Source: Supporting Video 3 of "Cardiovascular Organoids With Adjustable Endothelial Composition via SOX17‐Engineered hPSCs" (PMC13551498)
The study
The authors grow 3D cardiovascular organoids from a 2:1 mixture of unedited H9 human embryonic stem cells and H9 cells carrying a doxycycline-inducible SOX17 construct (doxycycline given on days 7 to 10). They then test how the organoids respond to drugs and to injury.

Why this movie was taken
It belongs to the isoproterenol (ISO) test. ISO is a beta-adrenergic drug; organoids received it for 3 days (about 100 µM by the stated dilution), with daily medium change. The supplement describes a brightfield video of contractile activity before (left) and after (right) ISO. This file shows only one field with one dark object, presumably the organoid, so it may be only one half of that pair; whether it is before or after ISO is not known. Brightfield, greyscale, no fluorescent marker; black bars at top and bottom are not part of the image. 25 frames; frame interval and scale are not stated.

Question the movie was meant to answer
Does the organoid move or change shape over time, where and by how much, and does this differ with ISO?

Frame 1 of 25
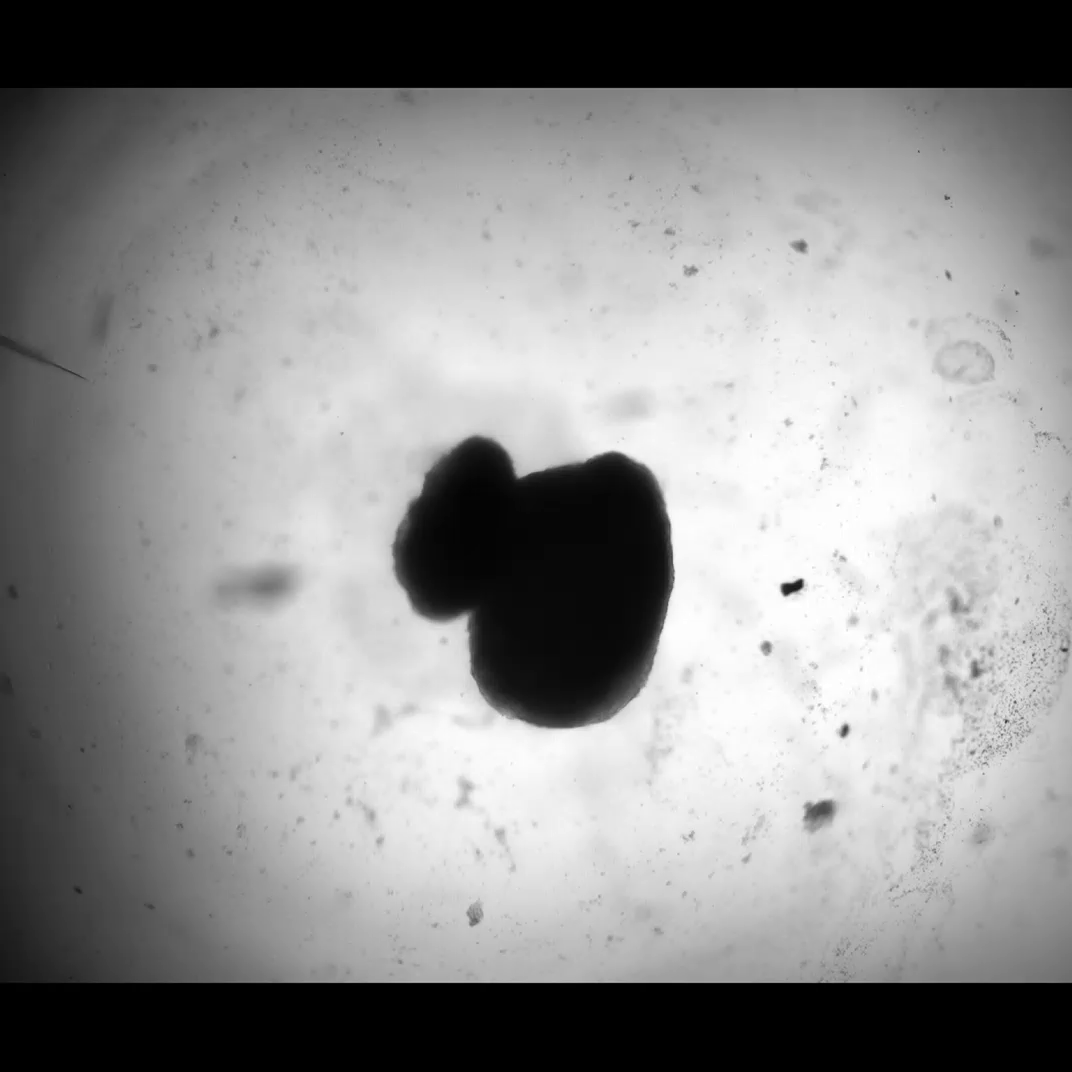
This is a cardiovascular organoid, a dense mass of human stem-cell-derived tissue that probably contains beating cardiomyocytes alongside endothelial and stromal cells. SOX17 is known from other work to promote endothelial fate, so its pulse in one third of the starting cells was presumably meant to add a vascular component. In cardiomyocytes, each action potential admits calcium, which triggers more calcium release from the sarcoplasmic reticulum and makes the sarcomeres shorten; gap junctions spread excitation so that coupled cells pull together. Isoproterenol acts through beta-adrenergic receptors, cAMP and PKA, normally making beats faster, stronger and quicker to relax. Three days at about 100 µM could instead desensitise the receptors or injure the muscle through calcium overload.

Here the organoid is a compact, continuous tissue with a large rounded body joined to a smaller lobe across two clefts, which could reflect fusion of two aggregates or uneven outgrowth. The tissue is too thick to transmit light except at its thin rim, so its cell types, any lumens and internal vessels are hidden, and contraction can be read only from movement of the outline. The margin is smooth and largely intact, with no obvious fraying. One frame cannot show whether the tissue is relaxed, contracted or quiescent, or whether it has received ISO.

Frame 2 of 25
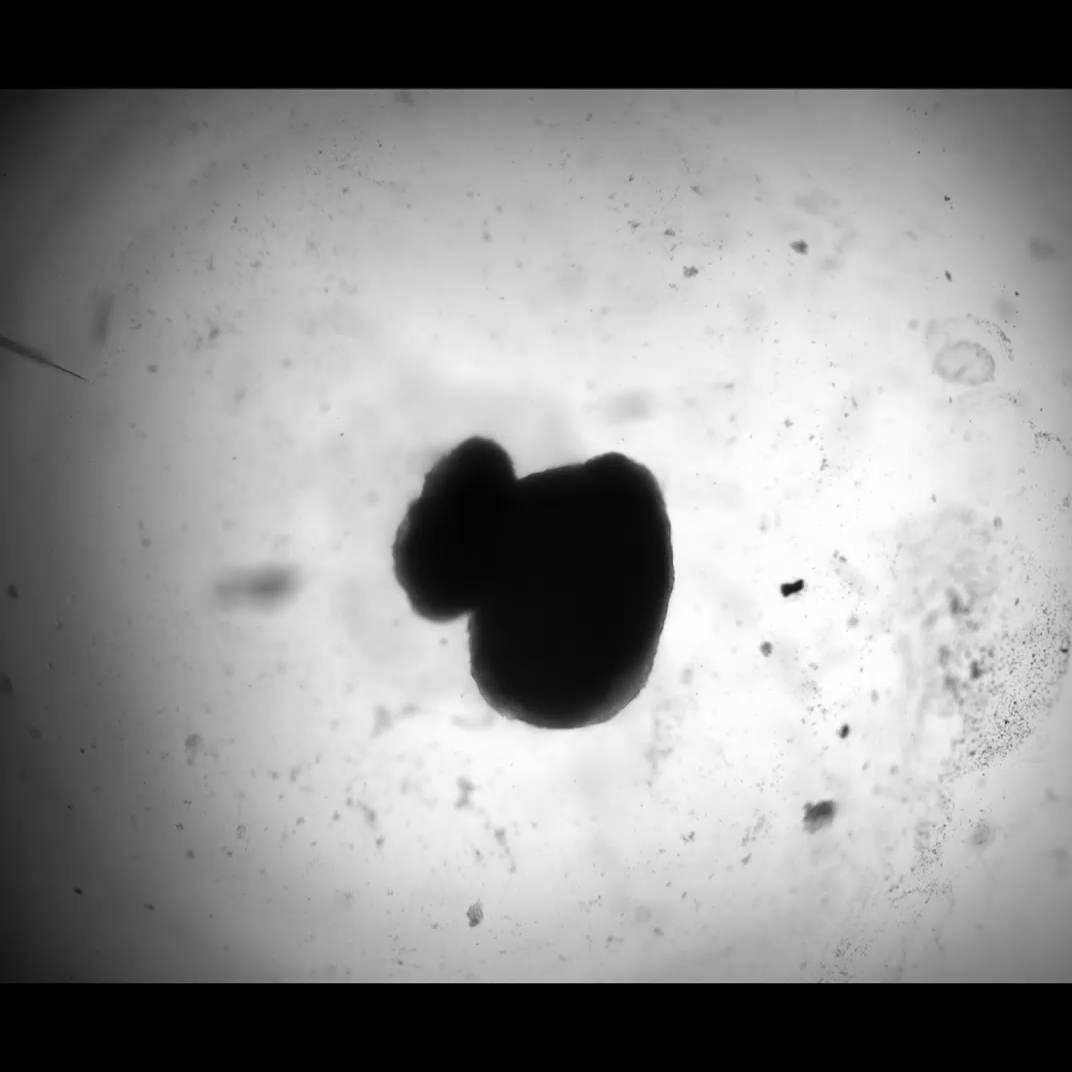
The organoid did not visibly contract or change shape over this interval. The large body, the smaller lobe and the two clefts between them keep the same outline, and the barely detectable offset is shared by the particles lying around the tissue, so it is a shift of the whole field rather than muscle shortening.

A contraction strong enough to deform the organoid should draw part of the margin inward or change the angle of a cleft relative to those particles, and neither happened. The cardiomyocytes may be resting between beats, with cytosolic calcium low and sarcomeres relaxed, or both frames may have caught a similar phase of the beat. Weak or local twitching inside the opaque core could also be too small to move the rim. With the frame interval unknown, one still pair does not show that the tissue is quiescent, and it says nothing yet about ISO.

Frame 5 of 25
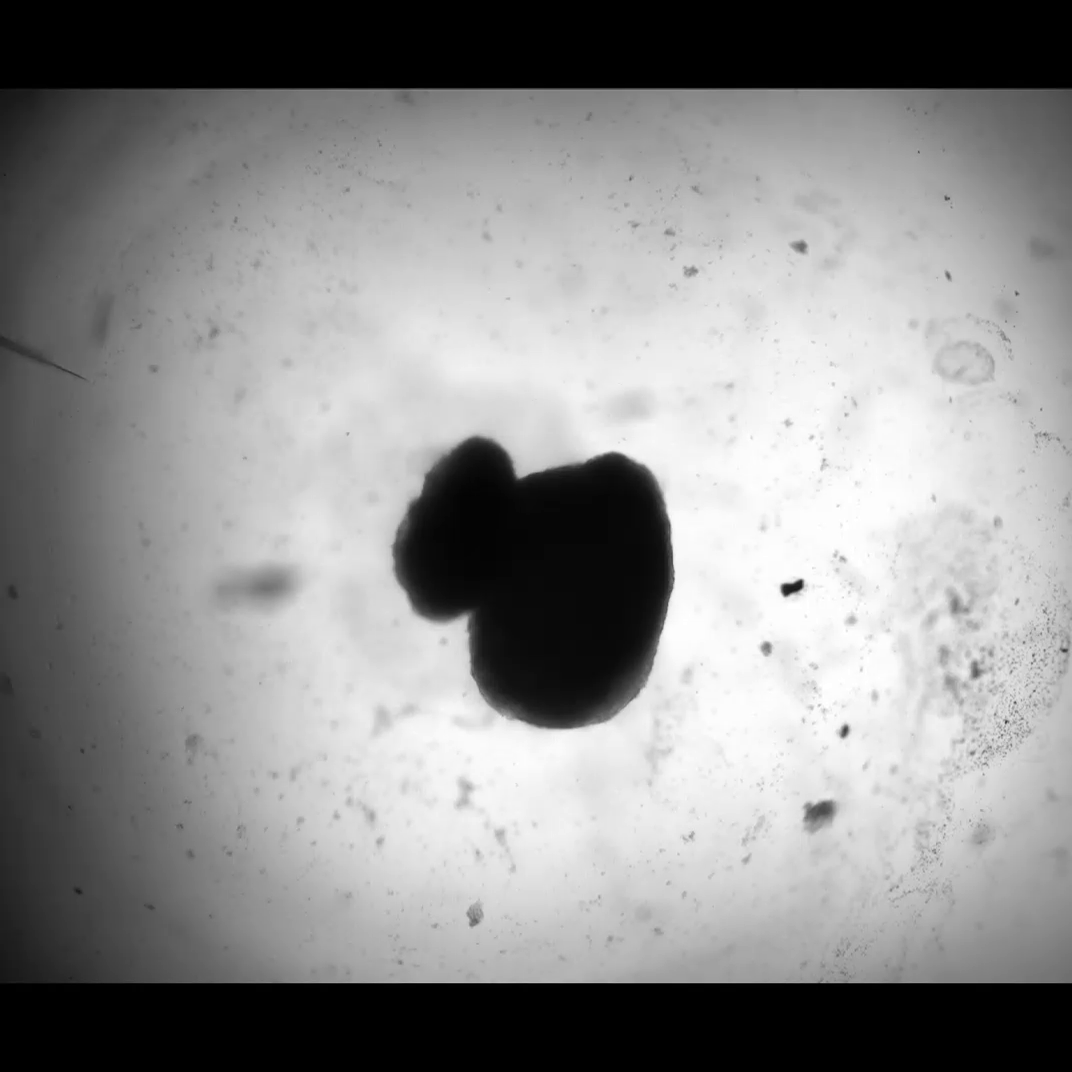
The organoid again shows no visible contraction: through four consecutive frames the large body, the smaller lobe and both clefts hold their outline, and the thin rim is not drawn inward anywhere. A tiny loose speck above the smaller lobe does creep steadily in one direction, so time is passing and the medium is moving slightly while the tissue stays still. The speck shows no back-and-forth jerk, giving no sign of beating strong enough to stir the fluid there.

This makes it less likely that two frames simply matched in beat phase, though regular sampling close to the beat period could still hide a rhythm. The cardiomyocytes may be in a long diastolic pause, or too few, too immature or too poorly coupled to deform this thick mass. Non-contractile stromal tissue could also absorb local shortening. Stillness alone cannot separate an untreated baseline from desensitisation or injury after ISO.

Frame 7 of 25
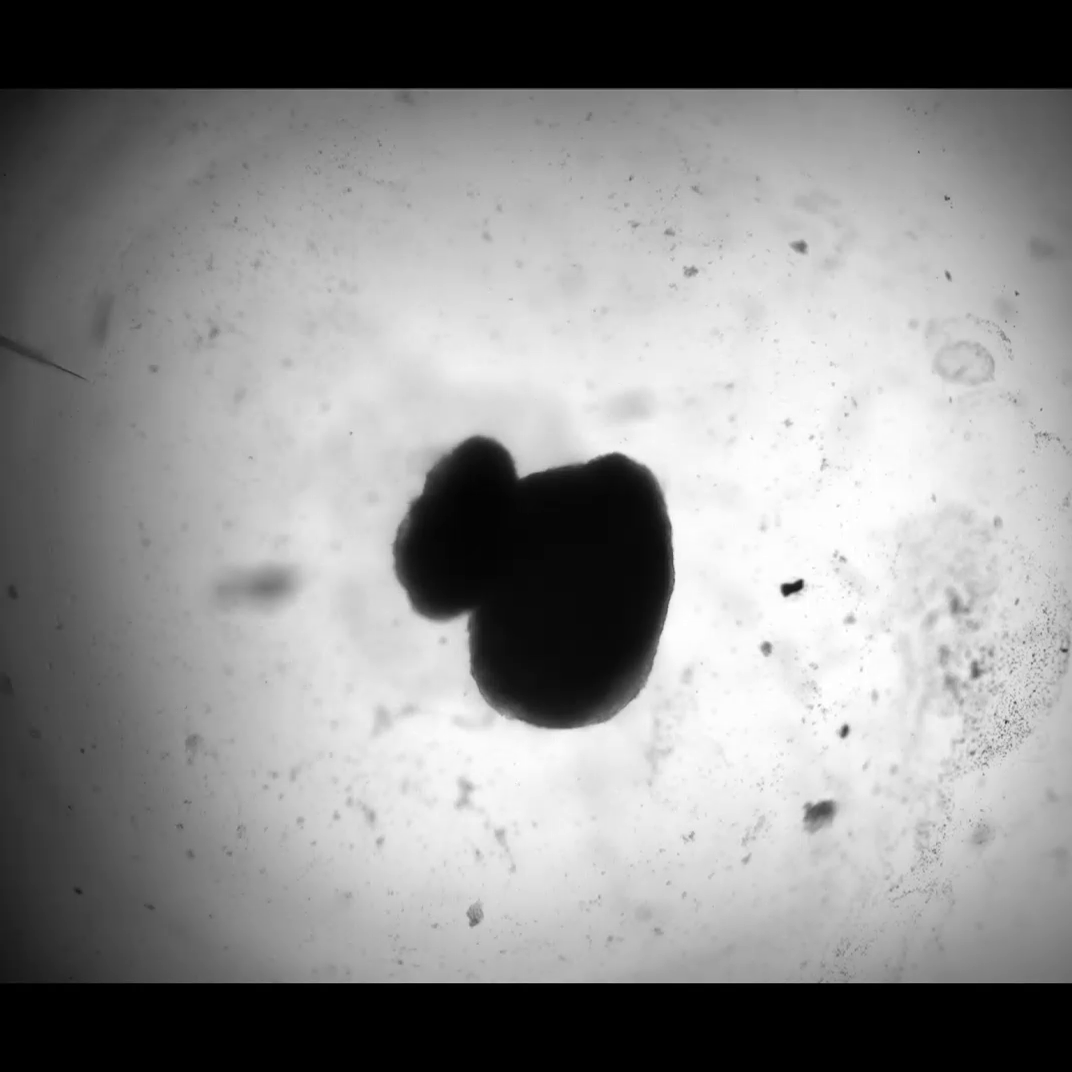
The organoid makes its first movement, in two steps. At frame 6 the upper margin of the large body sinks slightly near its shoulder, while the smaller lobe tilts a little outward and down. By frame 7 the lobe swings the other way: its tip and the upper cleft move toward the large body by about half a percent of the organoid's width, its lower edge lifts, and the upper and middle part of the large body's far flank pushes outward. The lower pole and the surrounding debris hold their places, so this is not another shift of the whole field.

A local dip followed by a larger swing fits a group of cardiomyocytes shortening inside the upper large body and then pulling the rest of the tissue round. However, most of the swing is close to a rigid turn of about half a degree around a point low in the large body, which also fits passive tilting of a loosely held organoid. The loose speck above the smaller lobe drifts the same way, but it keeps its slow, even pace while the tissue jumps, so medium flow explains little. Recoil in later frames would favour a beat; continued creep would favour drift. It does not yet bear on ISO.

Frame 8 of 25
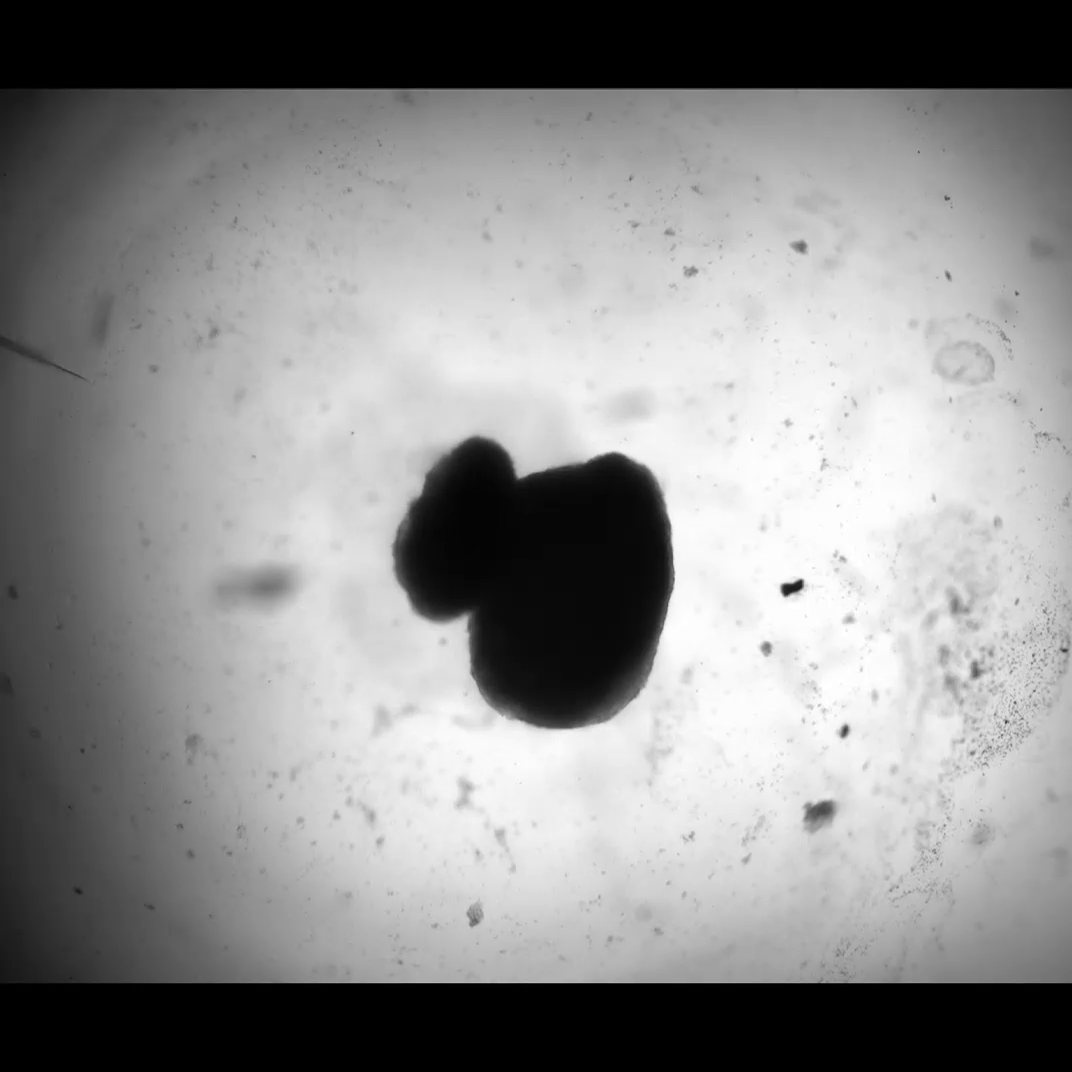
The upper organoid has recoiled, which favours a weak beat over drift. Within one frame the tip of the smaller lobe, the upper shoulder and the far flank of the large body give back most of their displacement, and the lobe's lower edge drops back as far as it had lifted. The lower pole stays in place throughout. The loose speck keeps creeping the other way, so medium flow does not explain the tissue's motion.

If the first shift was shortening, this is probably relaxation: cardiomyocytes pump calcium back into the sarcoplasmic reticulum through SERCA, cross-bridges release, and the stretched matrix and neighbouring cells spring back. The reverse assignment is possible, because the core is hidden and the clefts barely change. Both lobes turn back together, so the smaller lobe may be carried by muscle elsewhere.

The excursion is tiny for the size of the tissue, and one cycle gives no rhythm. It cannot show whether ISO is present.

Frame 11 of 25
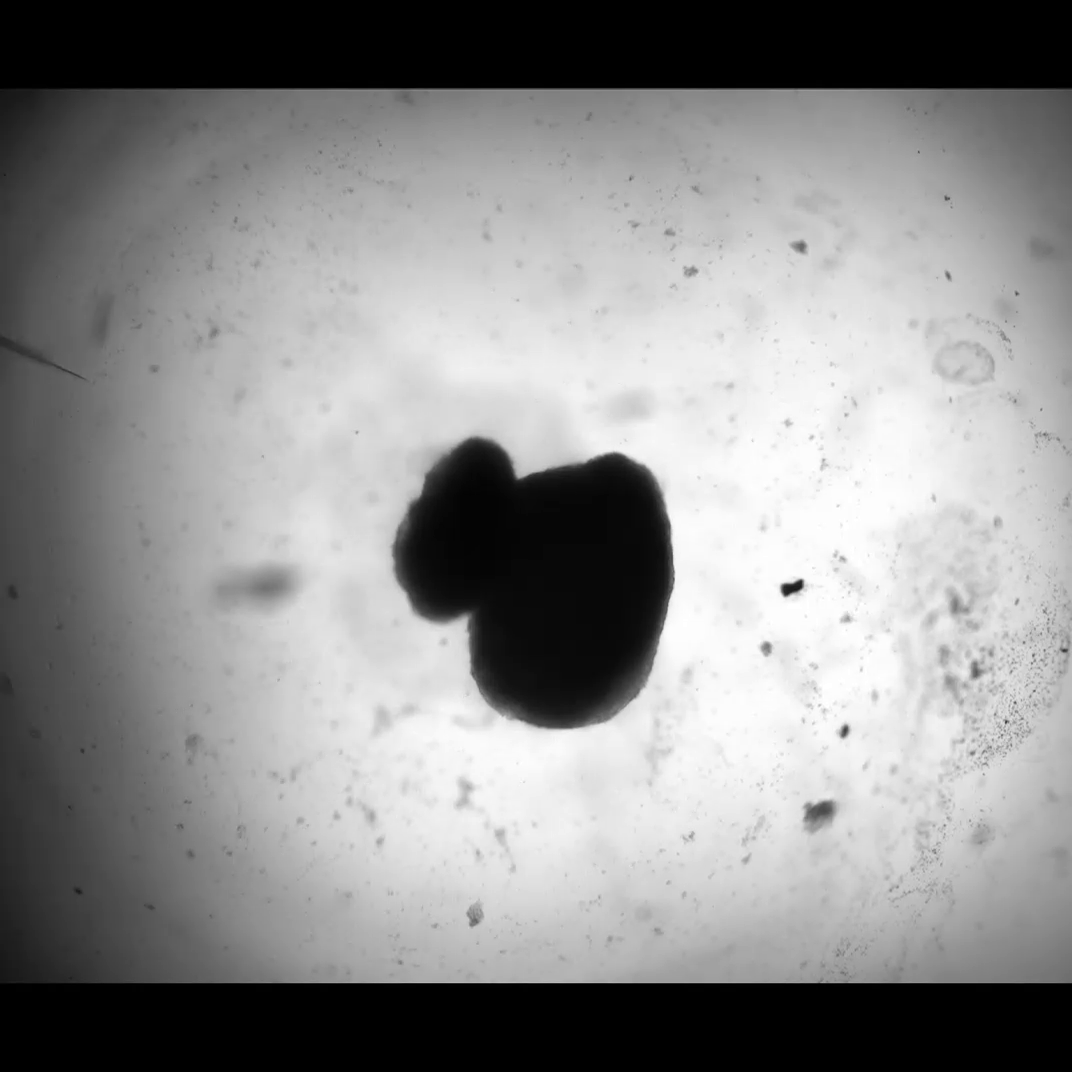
The organoid rests after its possible weak beat, then shows the first sign of another. The smaller lobe, upper cleft and upper shoulder of the large body finish settling and hold still through frame 10. At frame 11 the lobe tilts slightly outward and down, and the upper margin of the large body sinks a little near its shoulder, repeating the small dip that came just before the first swing. The loose speck keeps creeping the opposite way to the lobe tip, so the tissue is not being carried along by the medium.

An excursion, return and hold would suit a twitch followed by diastole, with cardiomyocyte calcium low and the sarcomeres relaxed while pacemaker-like cells slowly depolarise toward the next action potential. That cellular sequence is inferred. The new dip could be the earliest shortening of a second beat, beginning in the large body, but it is only a third or so of the first swing and no second swing has appeared. There is no rhythm to measure yet. A pause like this could occur in untreated tissue or in tissue with a blunted or damaged response after ISO.

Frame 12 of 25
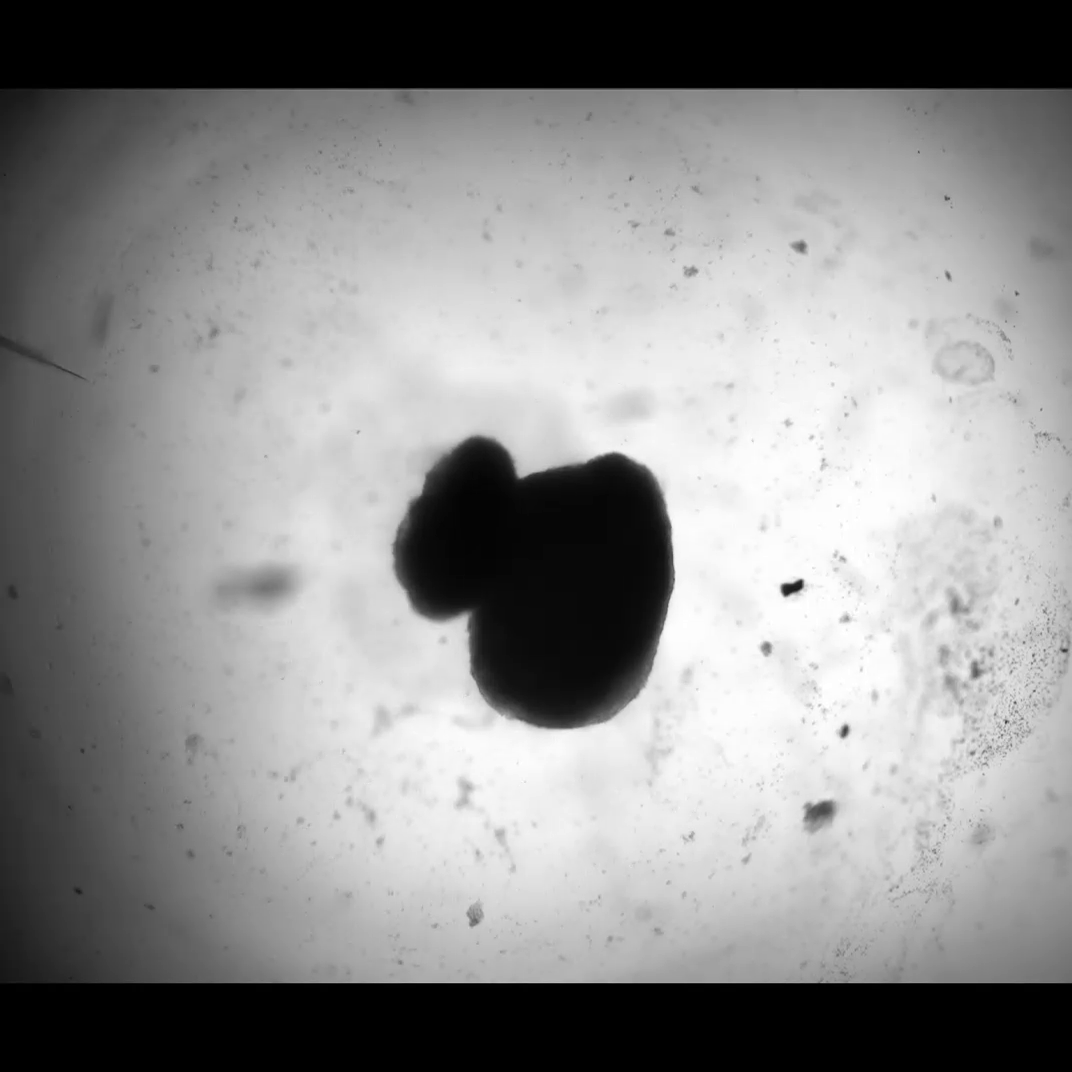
The organoid is probably making a second weak beat. After the small dip one frame earlier, the smaller lobe swings toward the large body and its lower edge lifts, reversing its outward tilt, while the upper and middle far flank of the large body pushes outward again. The lower pole stays in place, so the upper tissue is turning over a lower region that barely moves.

A return of the same dip and swing, in the same places, after a pause makes one passive wobble less likely. It fits a renewed action potential and calcium release in a coupled group of cardiomyocytes that lever the lobe as they shorten. Because the upper margin of the large body sinks before the lobe swings, the muscle may lie in the upper large body; that site is a guess, since the core is opaque.

The two swings are five frames apart, but without a frame interval this gives no rate. The movement is very small though clearly larger than the jitter at rest; a second recoil is needed to support a rhythm, and ISO status remains unknown.

